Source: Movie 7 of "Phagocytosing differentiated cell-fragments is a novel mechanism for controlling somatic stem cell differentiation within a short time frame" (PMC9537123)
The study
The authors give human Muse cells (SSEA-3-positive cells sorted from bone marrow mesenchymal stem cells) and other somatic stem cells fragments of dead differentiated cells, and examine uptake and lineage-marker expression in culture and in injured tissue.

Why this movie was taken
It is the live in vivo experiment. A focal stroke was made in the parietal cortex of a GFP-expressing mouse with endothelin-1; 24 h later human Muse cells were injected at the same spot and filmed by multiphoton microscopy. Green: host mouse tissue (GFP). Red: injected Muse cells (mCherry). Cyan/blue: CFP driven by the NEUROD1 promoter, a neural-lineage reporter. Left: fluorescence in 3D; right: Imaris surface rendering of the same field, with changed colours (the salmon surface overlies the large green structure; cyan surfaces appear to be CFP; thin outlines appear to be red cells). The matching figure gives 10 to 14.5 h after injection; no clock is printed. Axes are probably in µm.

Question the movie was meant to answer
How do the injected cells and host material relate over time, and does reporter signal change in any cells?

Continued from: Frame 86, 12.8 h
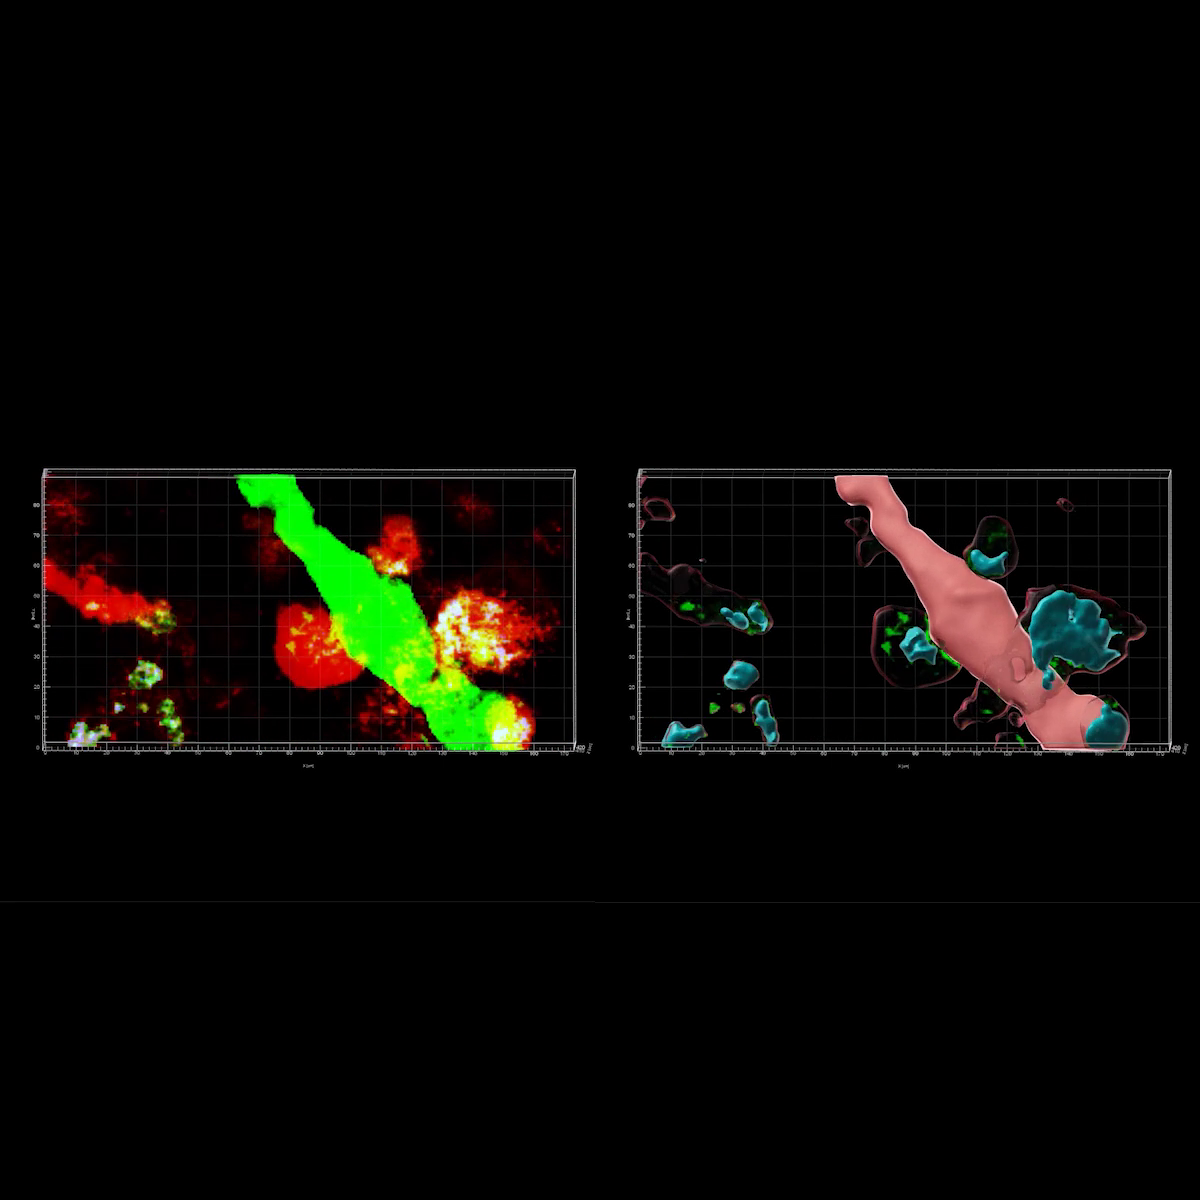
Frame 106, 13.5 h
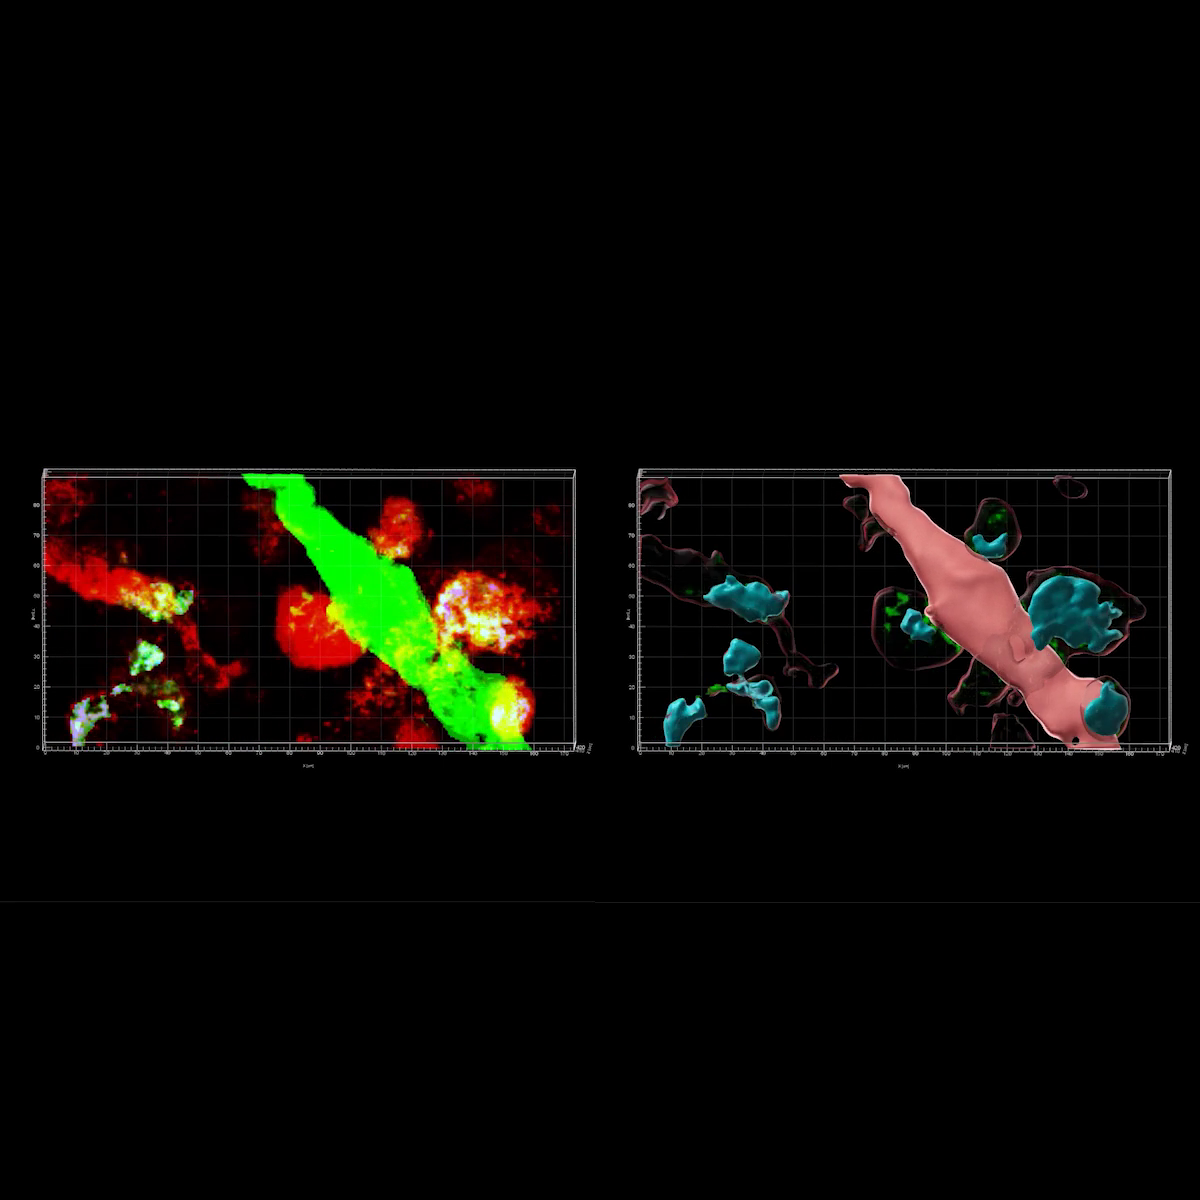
The elongated Muse cell now gives a stronger, though still partial, NEUROD1-promoter signal: its flickering CFP consolidates from 13.0 h and by 13.5 h covers a continuous stretch of about 25 µm. GFP expands over the same stretch at the same time, and the patch's outermost rim has little mCherry, much like the nearby debris-like cluster, so autofluorescent material at the cell remains possible.

What I called this cell's tapered tip is probably not its end. A thin mCherry process appears beyond it in pieces from 13.0 h, joining up over roughly 30 µm by 13.5 h, with a fork near its end. It could be a growing protrusion, but its piecemeal appearance along an already faint mCherry path makes an existing process coming into view more likely, and its shape alone does not make it a neurite. If it belongs to this cell, its lack of CFP argues against a soluble reporter filling the cytoplasm.

The compact cell loses its CFP surface and one GFP inclusion together at 13.3 h, and CFP returns at 13.5 h, which favours depth sampling over promoter switching. The smaller cell's CFP surface reaches along its far side at 13.0–13.3 h, then shrinks back to its GFP-rich end at 13.5 h, where the fluorescence had stayed brightest. The ragged and third cells remain CFP-positive.

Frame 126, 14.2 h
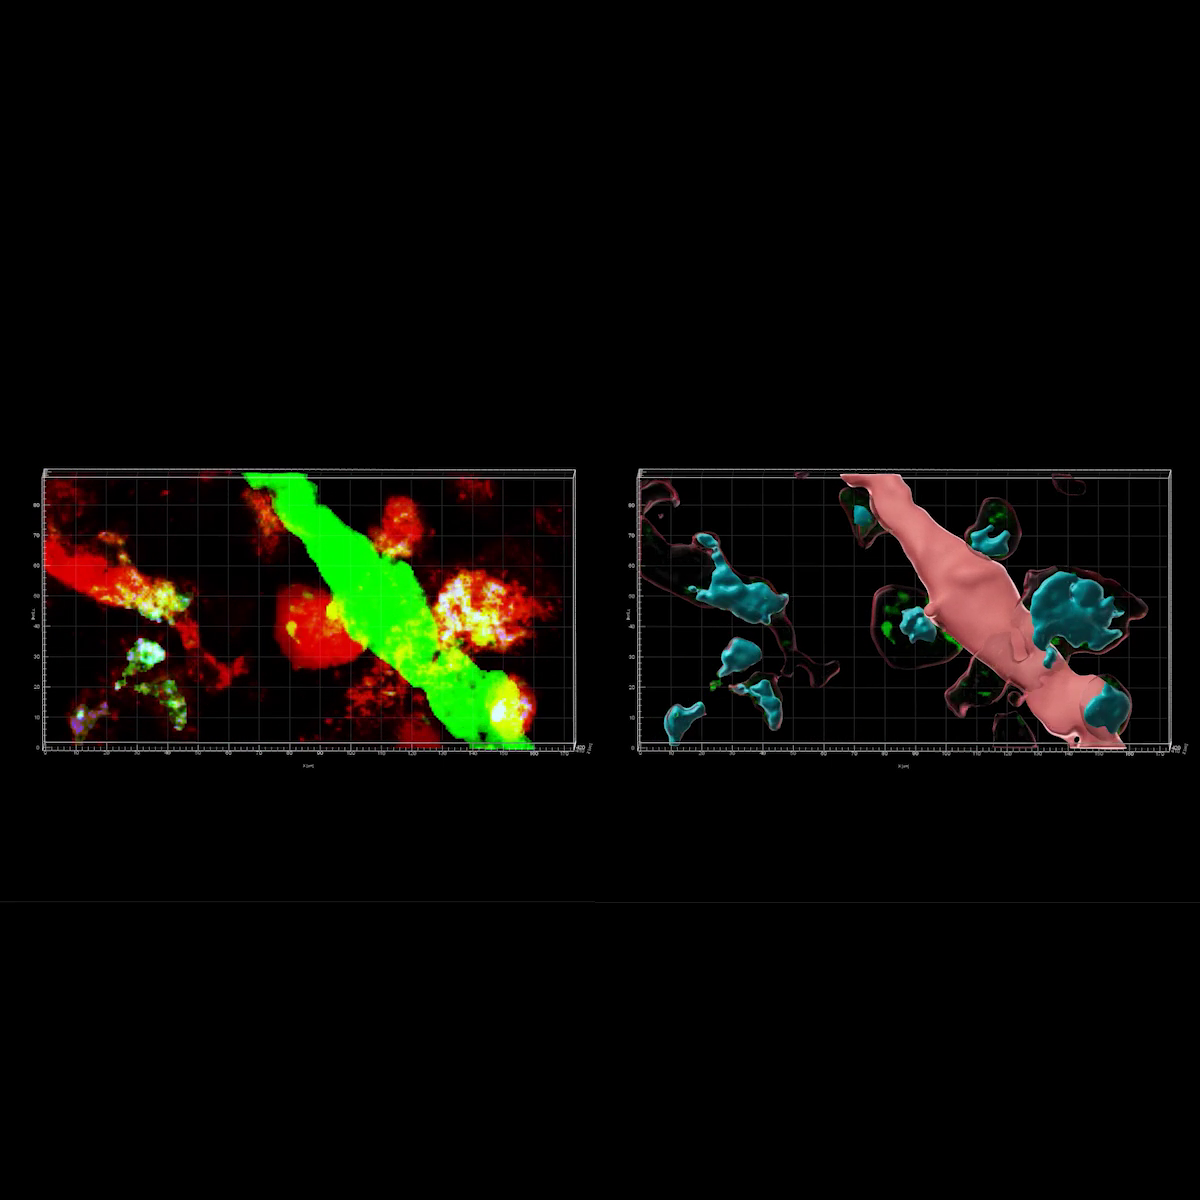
The elongated Muse cell's CFP now runs along a side strand about 20 µm long. The strand shows mCherry and GFP by 13.7 h; CFP appears at 13.8 h, already joined to the main patch, breaks briefly near the strand's end at 14.0 h and is continuous again at 14.2 h. Because mCherry strengthens there too, this is probably an existing branch becoming detectable rather than new growth.

The compact cell keeps a CFP surface longer than at any earlier time, from 13.5 through 14.2 h, but its fluorescence does not match: faint specks peak at 13.7–13.8 h and have almost gone by 14.0–14.2 h. This adds little to the case for NEUROD1-promoter activity. One GFP inclusion on the cell's far side becomes large and bright by 14.2 h, in the place where an inclusion has come and gone since about 11.7 h, while mCherry over that side dims. A shift in the depth sampled therefore explains it better than movement or fusion, and the inclusions' arrangement still looks fixed.

A faint Muse cell beside the upper host structure shows GFP, then a CFP surface only at 14.2 h, while its mCherry also brightens; one time point is not enough. The smaller cell's CFP surface again reaches its far side at 13.7–14.0 h, then retreats. The ragged and third cells stay CFP-positive.

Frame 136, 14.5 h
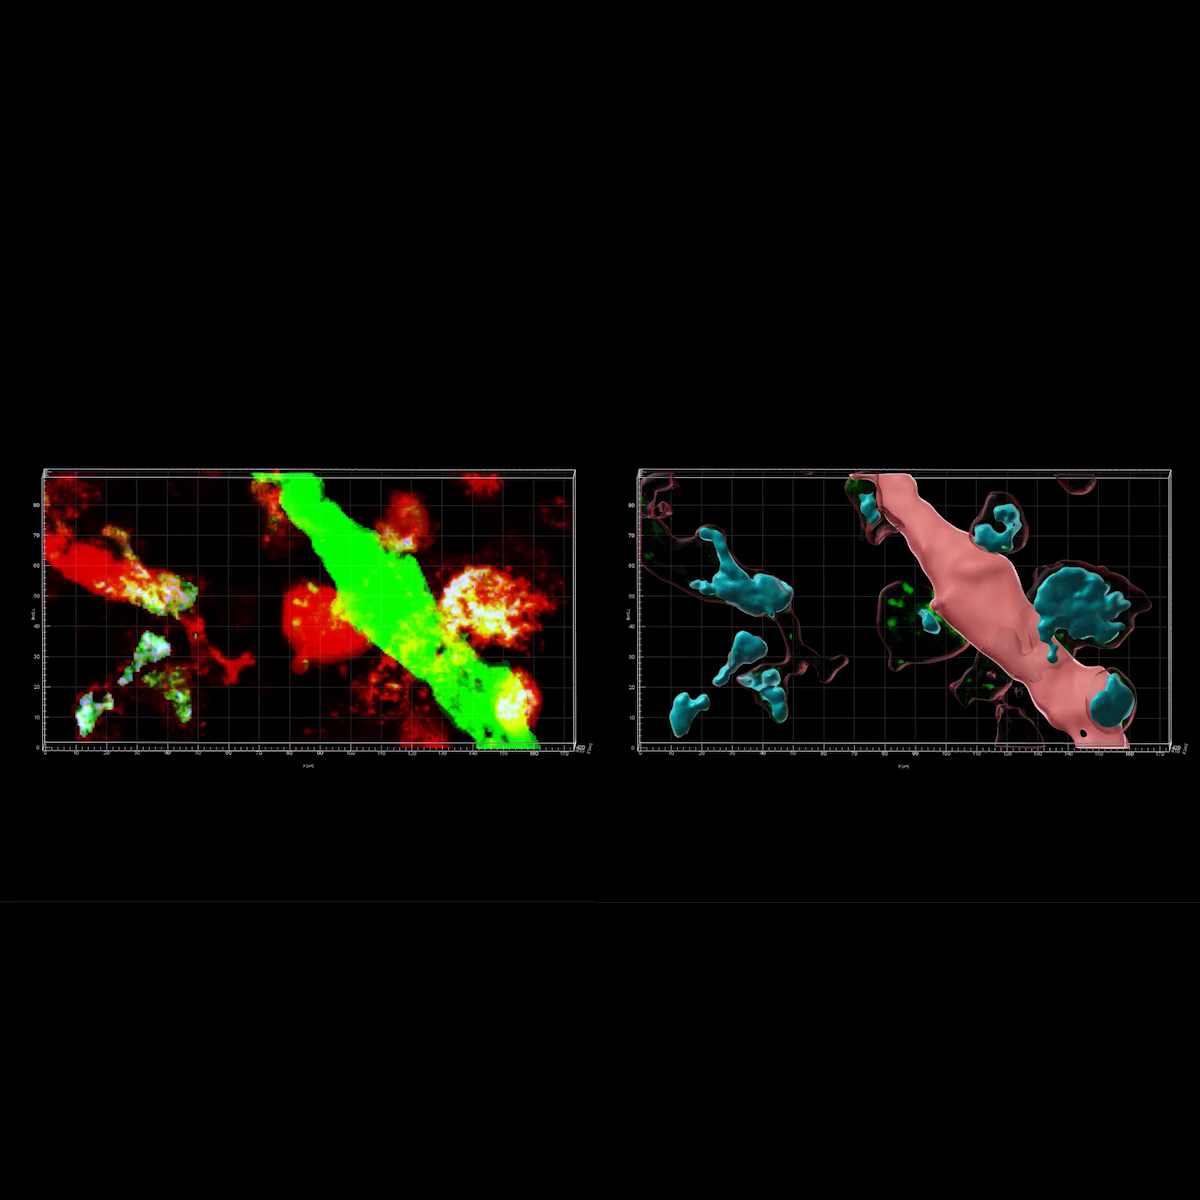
The elongated Muse cell's CFP keeps spreading, its patch and side strand together now spanning about 37 µm, so it has become the strongest of the late-appearing candidates for NEUROD1-promoter activity. CFP and GFP still extend together and the forked process still lacks CFP, which leaves autofluorescent material possible.

The smaller Muse cell above the host structure has its largest CFP surface so far, a curved patch through much of the cell at 14.5 h. Such far-side extensions have come and gone since 13.0 h, however, and its brightest CFP stays at the end facing the host structure, so this is not secure evidence of CFP filling the cytoplasm.

The compact cell's CFP surface shrinks to a small patch at the host border, too quickly for loss of stable CFP and with almost no signal in the fluorescence. Its large GFP inclusion elongates at 14.3 h, then looks smaller at the same site as the overlying mCherry brightens, so depth sampling is likelier than fragmentation. A small mCherry bulge at its lower edge, seen from 14.3 h, enlarges and holds a GFP speck by 14.5 h; its origin is unclear.

The faint cell's CFP vanishes and returns, so it remains unproven. The ragged and third cells keep the most sustained signal, still without clear migration.

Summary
Ischaemic cortex should supply debris from dying GFP-expressing host cells, and the authors propose that injected Muse cells engulf it and are steered toward the lost lineage. At 10.0 h, the compact and ragged mCherry-labelled cells beside a long host structure already contained or carried GFP specks without detectable CFP; only a small distant mCherry body had a CFP spot. A third cell at the structure's lower end had persistent CFP from about 10.3 h. The ragged cell showed CFP traces at 10.5 h, strands from 10.8 h, CFP through much of its body by 11.3 h and signal to 14.5 h. The smaller upper cell had CFP from about 11.5 h, brightest at its host-facing end; its far-side extent came and went from 13.0 h. The elongated cell's signal flickered from 12.3 h, consolidated by 13.5 h, reached a side strand at 13.8 h and was still spreading at 14.5 h. The compact cell stayed GFP-speckled with only faint, unstable CFP. The Muse cells largely kept their places around the host structure, so most displacement was tissue or field drift, not migration.

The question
The movie answers partly. Muse cells stay close to host structures and carry GFP specks throughout (10.0–14.5 h), consistent with uptake, but entry of a fragment is never seen and internal position is not proven. Reporter signal does change: the ragged cell is the clearest case (absent at 10.0 h, extensive at 11.3 h, sustained at 12.2, 13.5 and 14.5 h), and its CFP more than doubled between 11.2 and 11.3 h while mCherry barely changed. The elongated and smaller cells gained CFP later and less certainly. GFP clearly precedes CFP only in the ragged cell; in the other two they emerge almost together, and order would not show that debris caused NEUROD1-promoter activity. GFP bleed-through is unlikely, because the far brighter host structure gives almost no CFP, but CFP spill into the GFP channel, depth shifts and autofluorescence remain possible. The timing is early: Muse cells in another mouse stroke model were reported to express NeuroD on day 3, and lineage markers after uptake within 15 h to several days (PMC11983611). A reporter alone does not establish neuronal identity.

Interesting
First, the compact cell has extensive host contact and GFP specks that keep their places for 4.5 h without CFP of their own, yet it has the weakest CFP of the large cells. Contact or cargo quantity may matter less than debris type, digestion or cell state. I am moderately sure of the contrast, not its cause; feeding defined neuronal or glial debris and tracking single cells would test it.

Second, small bodies near the elongated cell carry GFP, CFP and mCherry-channel signal at similar strength (12.0–14.5 h). I favour autofluorescent debris or phagocytes, with low to moderate confidence, because microglial granules emit over several bands (PMC8973892). Spectral or lifetime imaging and Muse cells lacking the reporter would test this.

Third, CFP stays patchy and tracks GFP, and the elongated cell's forked process, visible from 13.3 to 14.5 h, carries mCherry but no CFP. In the authors' culture movie with a GATA-4 promoter, the reporter starts as specks but later fills the cell body beside the GFP debris. I am fairly sure of the contrast and unsure that the process grew or is an early neurite. Deeper, drift-corrected stacks, followed by human-specific, CFP, tubulin and MAP2 staining, would help.

